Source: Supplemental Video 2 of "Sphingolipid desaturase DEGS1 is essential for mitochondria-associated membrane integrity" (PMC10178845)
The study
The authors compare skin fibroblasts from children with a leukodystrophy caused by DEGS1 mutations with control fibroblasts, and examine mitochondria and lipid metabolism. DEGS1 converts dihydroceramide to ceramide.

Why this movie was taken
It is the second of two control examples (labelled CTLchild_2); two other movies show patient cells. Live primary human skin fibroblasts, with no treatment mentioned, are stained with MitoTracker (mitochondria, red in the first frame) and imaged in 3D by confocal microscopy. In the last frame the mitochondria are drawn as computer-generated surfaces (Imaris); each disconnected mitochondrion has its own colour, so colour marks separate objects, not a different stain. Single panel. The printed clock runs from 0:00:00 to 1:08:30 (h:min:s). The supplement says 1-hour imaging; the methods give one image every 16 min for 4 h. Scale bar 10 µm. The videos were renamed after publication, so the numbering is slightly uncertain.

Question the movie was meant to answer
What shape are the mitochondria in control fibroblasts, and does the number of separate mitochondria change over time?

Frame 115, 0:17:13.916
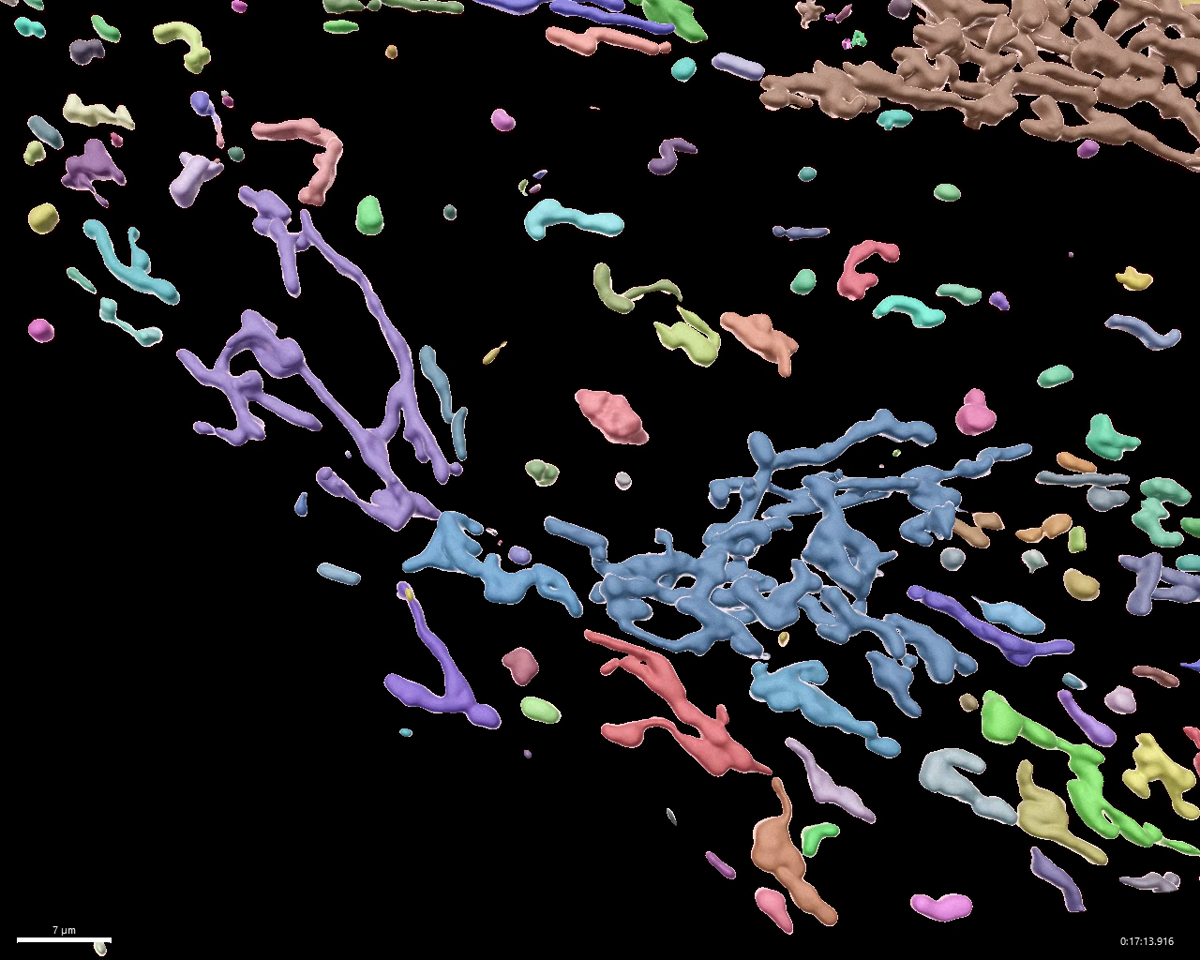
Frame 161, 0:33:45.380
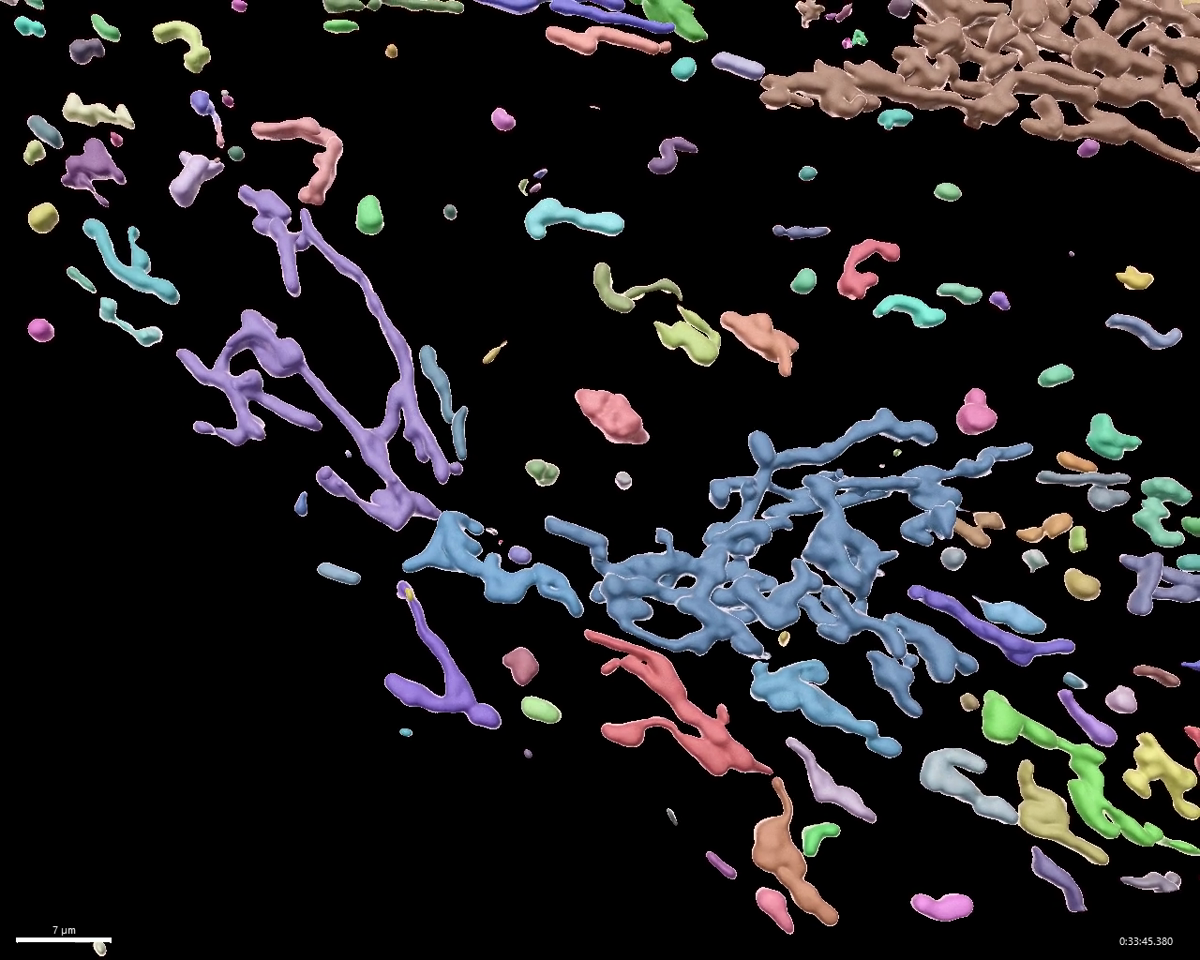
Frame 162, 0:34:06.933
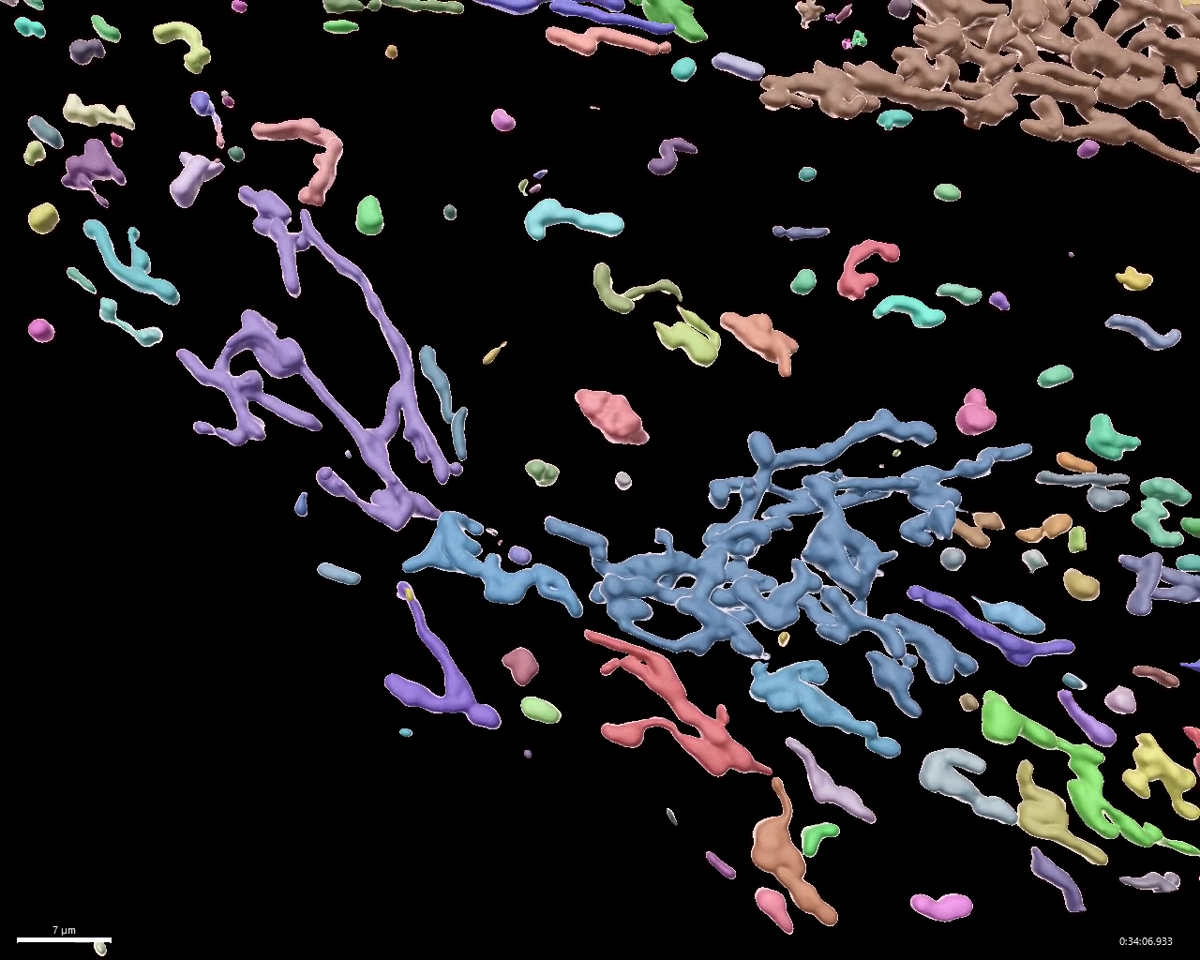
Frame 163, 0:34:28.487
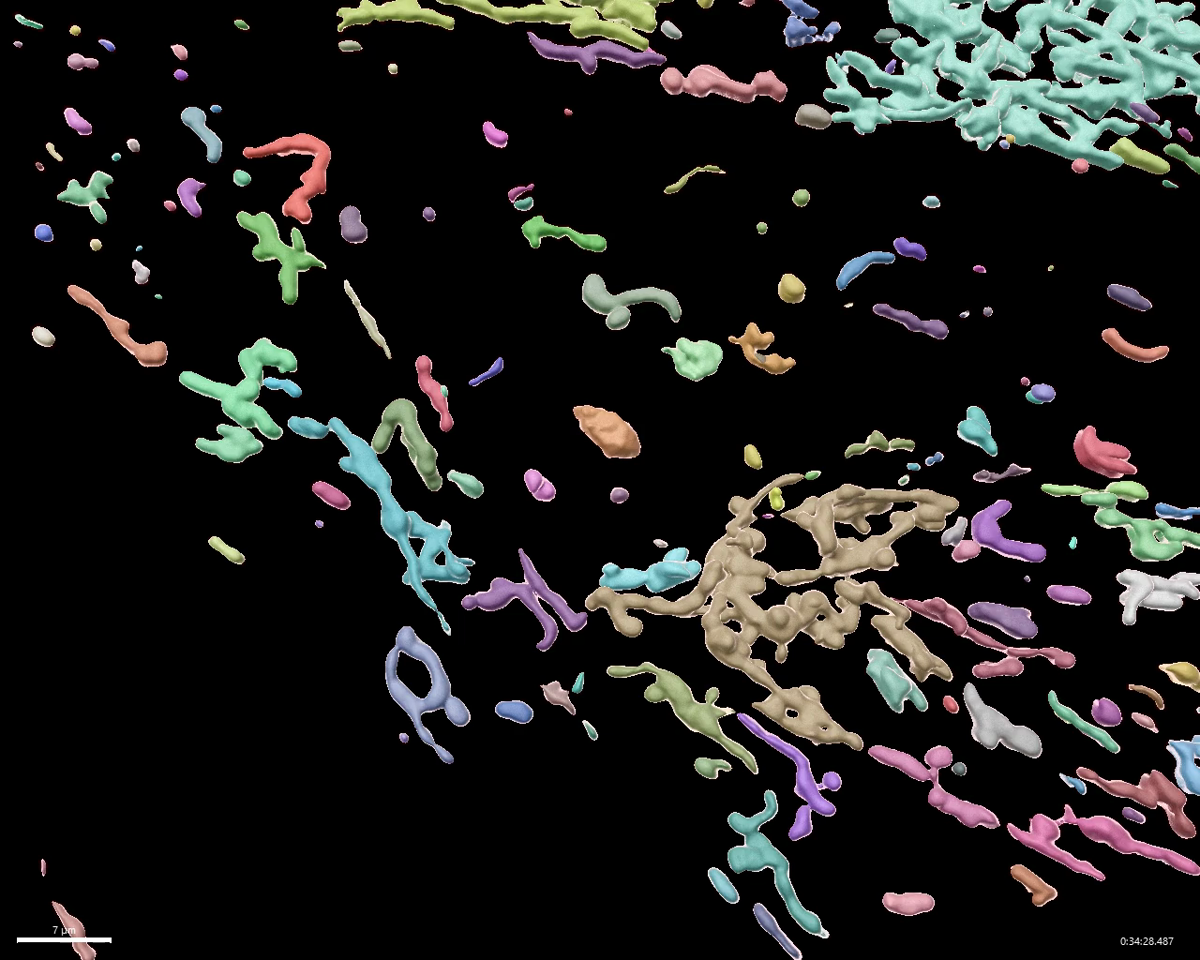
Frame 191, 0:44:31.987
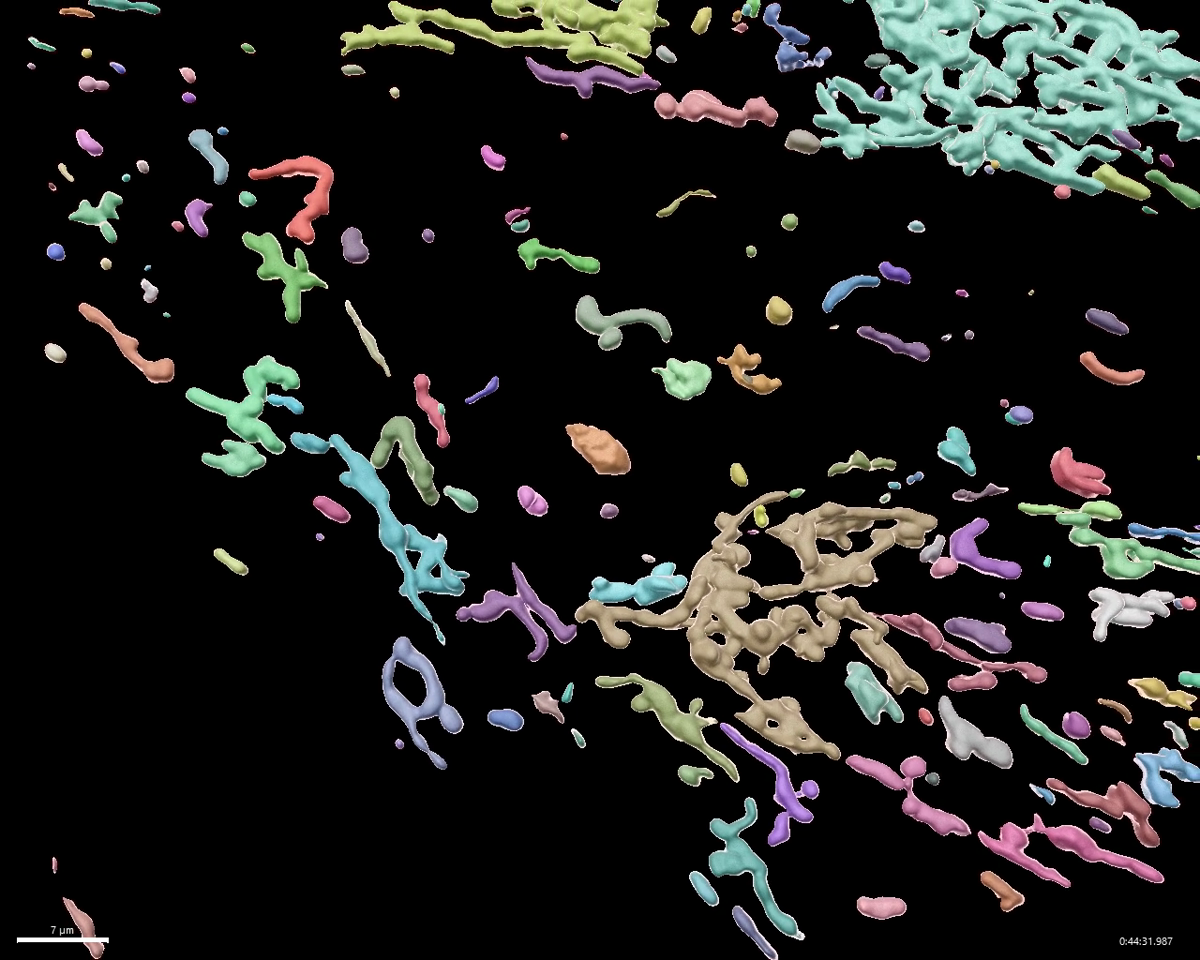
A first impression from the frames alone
Neighbouring control cells diverge: one network breaks up while the other stays connected. Seen: both cells start with a large branched network. The lower one loses its peripheral arm by the 0:17 stack, is a compact core by 0:51 and is mostly short pieces at 1:08. The upper one remains a large looped network and splits only in the last stack. Both share dye, medium and nominal light exposure. Inference: the cells may differ in metabolic state, cell-cycle stage, light sensitivity or fission drive. Differences in staining brightness or cell height relative to the surface threshold could also produce this. A pooled whole-field count hides the divergence.

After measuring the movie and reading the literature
Neighbouring cells' mitochondria: one crumbles, one holds
In one pair of control skin cells, one cell's drawn mitochondrial network breaks into small pieces over an hour while its neighbour's stays mostly joined, but both networks also get thinner, so part or all of the break-up may be fading dye crossing a fixed drawing threshold.

The decisive test cannot be run: red signal is shown only at time zero, so nobody can see from this movie whether faint tubules still bridge the later gaps. What follows rests on one pair of cells; none of the other three movies shows a similar opposed pair.

The reader saw the lower cell's mitochondrial network break up while the upper one stayed whole. The pixels agree. The movie carries five surface sets that change abruptly. In full views the lower cell's largest object falls from 0.36 to 0.13 to 0.03 of its mitochondrial area, and its count rises from 112 to 189. The upper cell goes 0.59, 0.77, 0.59, with 43, 32 and 51 objects. Silhouettes that ignore colour give the same course, and zoomed views show a fall at each switch. Three corrections: the upper cell first gains connection, so its final split only returns it to its start; the lower cell was already the more broken one; and its lower-right part loses area but does not gain pieces.

The meaning is less clear. Both cells' drawn mitochondria also shrink: area to 0.65 (upper) and 0.50 (lower), width by 20% and 31%. Thinning occurs in all four movies, most strongly here. I asked what fading alone would do. Raising one threshold on the first red image until each cell lost its observed area left the upper network at 0.61, as seen, but cut the lower to 0.20. A sparse network falls apart sooner than a dense one, so the direction of the divergence needs no difference in physiology.

Fading does not reach the whole effect. The lower cell ends at 0.034, not 0.19-0.23, with 178 objects rather than 91-126, and the upper cell's gain is also beyond it. Some true fission in the lower cell is a fair inference. Against it, the lower cell needed the higher threshold at both times, dimming was uneven across the field, and my model is flat. Lower-cell dye loss or focus drift therefore stays nearly as likely. Phototoxicity, cell cycle and metabolic state are untested.

The paper shows this field at time zero and plots pooled counts; the divergence is not described. Networks near a connectivity transition are known to be highly sensitive, threshold alone shifts cluster counts in fibroblasts, and cell-to-cell variation is established. The practical value is a caution: a whole-field count can be carried by one sparse, fading cell. Raw later stacks with thresholds scaled per cell would decide.

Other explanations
1. Dimming, focus or threshold artefact alone, including a lower-cell-specific loss of dye or depth: about 40%. For: thinning in all four movies, worst here and worst in the lower cell; dimming not uniform, since faint top-left mitochondria kept 75% of area although a threshold like the lower cell's would leave about 35%. Against: one area-matched threshold does not reach the lower cell's end state, nor the upper cell's gain.
2. True divergence alone, with the thinning of mitochondria being real: about 10%. For: the fall at every switch and the upper cell's gain. Against: a 31% loss of drawn width, and thinning in all movies, is more easily dye or threshold (inference).
3. Cause of any true part: phototoxic fission, cell-cycle or metabolic state. Untested; the movie has no cell-cycle, potential or light-dose readout.
4. Cells leaving the field: not supported; full views have the same scale and nearly the same extents.
5. Colour segmentation error in my count: unlikely; colour-blind silhouettes give 0.42, 0.13, 0.03 for lower and 0.60, 0.77, 0.61 for upper.

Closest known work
Nearest: PMC3486901 (opened). Model with image data; the largest-cluster fraction marks a percolation transition at about 30%, measured value 35±20%, and the network is very sensitive to small fission/fusion changes near it. Same: the quantity and the wide range. Left as new: only that two neighbours in one field are followed apart over an hour. My fractions are projected area, theirs network segments, so values are not directly comparable.
PMC5762699 (opened): mouse fibroblast networks; largest cluster and cluster number plotted against image threshold; networks near critical. Same: a threshold alone alters clusters. Differs: in the passages read, no two cells followed over time.
PMC11853634 (opened): confocal laser plus red mitochondrial dyes alters mitochondrial shape in human fibroblasts, reversibly. Differs: pearl-necklace form when fission is restricted, absent in its control cells.
PMC3260148 (opened): MCF-7 cells vary from cell to cell in networked/fragmented state. Differs: cancer cells, classified per cell.
PMC11541191 (opened): reports that global thresholding tolerates moderate bleaching, which speaks against a bleach-only reading if such thresholds were used here (not stated); also smaller, more numerous mitochondria after long mounting.
PMC5056443 (abstract only): actin cycles drive local, temporary fragmentation.

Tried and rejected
Uniform field-wide dimming as the full account: rejected, because faint top-left and top-right areas kept 75% and 96% of drawn area while brighter lower-cell areas kept 50%. This cuts both ways: it leaves lower-cell-specific dye or focus loss open. In-plane erosion of t0 surfaces as a null: at the t4 area loss it left the lower cell's largest fraction at about 0.24 and the upper's at 0.62-0.64, so it too gives the direction but not the size. Colour error: rejected by colour-blind silhouettes. Scale change: rejected by scale bar. Repeat in other movies: not found, 0 of 3. Cell-wide break-up of the lower cell: not found in its lower-right part. Raw-intensity test of the gaps at later times: not possible, red is shown only at the start.

